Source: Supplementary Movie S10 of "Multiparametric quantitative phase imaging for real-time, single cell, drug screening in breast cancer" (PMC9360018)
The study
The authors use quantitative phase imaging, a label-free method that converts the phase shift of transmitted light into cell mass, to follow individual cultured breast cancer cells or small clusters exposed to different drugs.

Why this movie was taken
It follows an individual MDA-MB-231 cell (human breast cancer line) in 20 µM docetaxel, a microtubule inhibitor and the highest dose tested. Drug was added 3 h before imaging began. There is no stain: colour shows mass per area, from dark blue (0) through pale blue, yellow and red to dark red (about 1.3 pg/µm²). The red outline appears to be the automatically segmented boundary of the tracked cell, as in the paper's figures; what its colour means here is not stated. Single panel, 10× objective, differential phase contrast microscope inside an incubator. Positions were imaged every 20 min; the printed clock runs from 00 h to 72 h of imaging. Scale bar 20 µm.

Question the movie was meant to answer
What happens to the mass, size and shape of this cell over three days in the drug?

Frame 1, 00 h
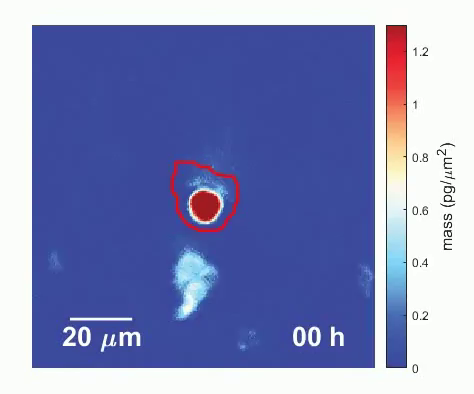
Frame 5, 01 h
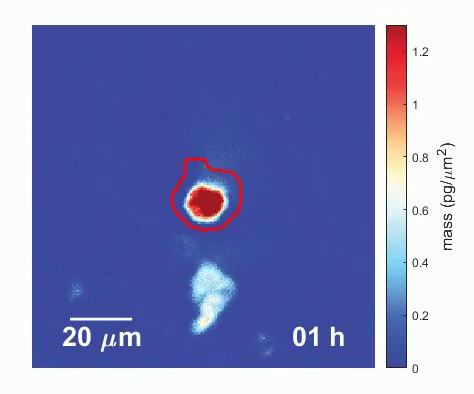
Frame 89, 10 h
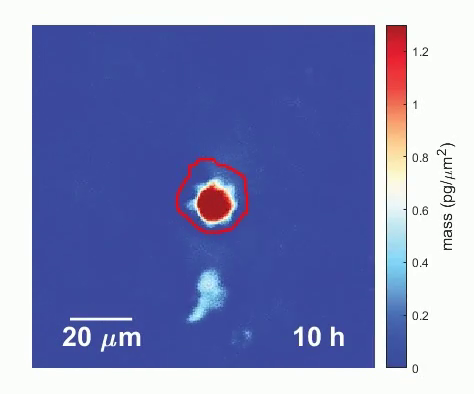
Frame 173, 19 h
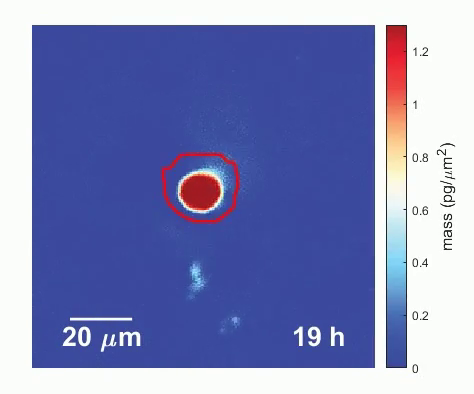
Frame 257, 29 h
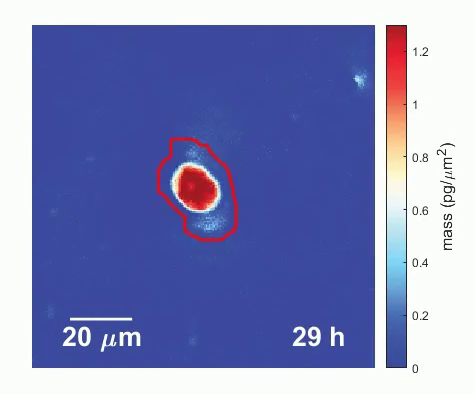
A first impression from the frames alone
Roughly fourfold growth from daughter-like size, with no visible mitosis over 72 h in the highest docetaxel dose. Seen: the compact body widens from 11-12 µm to about 34 by 29 µm. Area times density reads about 210-235 pg at 26 h, 285-300 pg at 38 h, 400-430 pg at 53-56 h and 500-600 pg at the end, with no furrow or rupture. It passes the roughly 310 pg of the study's untreated mitotic cell at about 40 h. Established: taxanes usually stall cells in mitosis, followed by death or undivided exit. Inference: a cell that starts at newborn size and behaves like interphase may never have entered mitosis during the film. That would mean biosynthesis continuing through a G1/S/G2 block or endocycling, rather than the usual arrest and slippage. Caveat: early mass is hidden by the saturated scale, and weak-phase recovery may underestimate tall round cells, so spreading itself could inflate part of the apparent gain.

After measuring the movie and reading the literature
Breast cancer cell quadruples without dividing in docetaxel
One filmed breast cancer cell, starting near the size of a newborn cell, grows about fourfold over three days in a high dose of a cell-division drug without dividing; the source paper already plots this growth, and whether the cell ever tried to divide cannot be settled from this film.

What cannot be tested comes first: the movie has no DNA or cell-cycle marker, and the only clear mitosis filmed at this magnification (S4) has no outline drawn. So "never entered mitosis" cannot be decided here.

What is seen, in 1 of 1 docetaxel cell filmed, is growth without division. Inverting the colour scale at all 216 timepoints, the body goes from about 138 to 765 µm² and apparent mass from at least 148 to about 613 pg. Early mass is capped by the display, but the paper's unsaturated curve (Fig. 4c, squares) runs from about 165 to 610 pg, 3.7-fold, and matches my values. The first reader's fourfold is right; his 310 pg benchmark is not, being a saturated reading. Control tracks end at about 390-415 pg, which this cell passes near 50 h. Apparent mass also follows shape: short fluctuations gave exponents of 0.44-1.17, the one large contraction about 0.28, so part of the gain may be optical and I could not bound it.

Is a mitosis hidden? Control divisions are obvious: S4 and 5 of 5 detected in S1 round up and split within about an hour. S10 shows no such event. In S4 the dim margin nearly vanishes in mitosis (0.017-0.037); in S10 it never falls that far at four of five settings. But at the strictest threshold 3 of 108 timepoints do, and on S1's coarser images the measure fails to separate mitoses from other compact cells. I therefore give the margin little weight. Stronger are the near-newborn starting mass and steady growth through the rounded first 37 h, since mitotic arrest stops growth in lymphoma cells; carrying that to docetaxel in this line is inference. Arrest followed by slippage, documented in MDA-MB-231 at 125 nM, stays the main rival. Slow G1, G2 block and endocycling cannot be separated.

The paper already plots this growth, cites the movie for the large mass and infers that cells unable to divide re-enter the cycle. Giant taxane-treated cells, including endoreplicating ones, are known. What is left is narrow: this film does not itself show the failed division the authors infer, and growth stops after about 63 h without comment in the passages I read. An H2B or FUCCI recording at this dose, with raw phase maps, would decide it. Observation confirmed and in the source paper; the no-mitosis reading is about even.

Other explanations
1. Mitotic arrest in the rounded phase, then slippage and spreading (about 0.25). For: reported for MDA-MB-231 in 125 nM docetaxel, round then flat (PMC6962214); this cell is round about 37 h, then spreads. Against: growth while round, small starting mass, margin retained at most settings, spreading over 30 h. Not excluded.
2. Abnormal division or slippage before filming (3 h in drug), so the film shows the following interphase (about 0.15). For: nearest to the authors' account. Against: an undivided slipped cell should start near 400 pg; a small product of multipolar division remains possible, and is itself compatible with no mitosis in the film.
3. Brief mitosis missed, e.g. the 54 h contraction at about 420 pg, near control division mass (about 0.1). Against: spots alike before and after; control divisions (S4, and 5 of 5 in S1) end in two cells.
4. Gain produced wholly by spreading, colour cap or segmentation (about 0.1). For: fluctuation exponents up to 1.17. Against: unsaturated published curve (which could share a phase bias), 9% loss at a 28% contraction, and S4, where rounding did not lower mass (268 to >=331 pg).
5. Debris inside the outline at 63-68 h: minor; my body mask leaves most of it out.

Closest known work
Nearest: PMC9360018 (source, opened): same growth curve; differs in inferring re-entry after failed division. Left as new: only the unproven remark that this one cell shows no mitosis-like episode on film.
PMC6962214 (opened, keyword passages): MDA-MB-231, 125 nM docetaxel, 72 h time-lapse; mitotic arrest, then death or slippage to large multinucleated cells. Same line and drug, 160-fold lower dose, no mass.
PMC5177773 (opened, keyword passages): paclitaxel giant ovarian cancer cells by endoreplication, with FUCCI/H2B; the followed cell was first blocked in mitosis.
PMC6534395 (opened): several mitotic arrests stop growth in L1210; vinca drugs leave G2 growth unaffected. No docetaxel.
PMC12871375 (opened, keyword passages): breast cancer cells endocycle under genotoxic drugs.
PMC11084142 (opened, keyword passages): nocodazole gives polyploid HCT116 after mitotic exit.
Abstract only: PMC2033844, PMC13672370, PMC12863304.

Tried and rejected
Dense-spot count as mitosis detector: fails, it fires in every timepoint before 37 h. Saturated-core runs (>0.9): threshold also misses S4's mitotic cell (0.45-0.51), counts for nothing. Absolute halo area: outline could contaminate, replaced by fraction. Outline residue: just beyond the outline the S10 dim fraction is 0.06-0.08 at threshold 0.1, so background alone may exceed S4's mitotic level there; at 0.15 it is 0.004 and the separation holds (S10 minimum 0.015 against S4 0.002). S7 outlined cell compacting at 26-39 h keeps 0.26-0.51, but is not a mitosis, so it does not validate the test. S1 mitoses at coarse scale: test fails to discriminate.

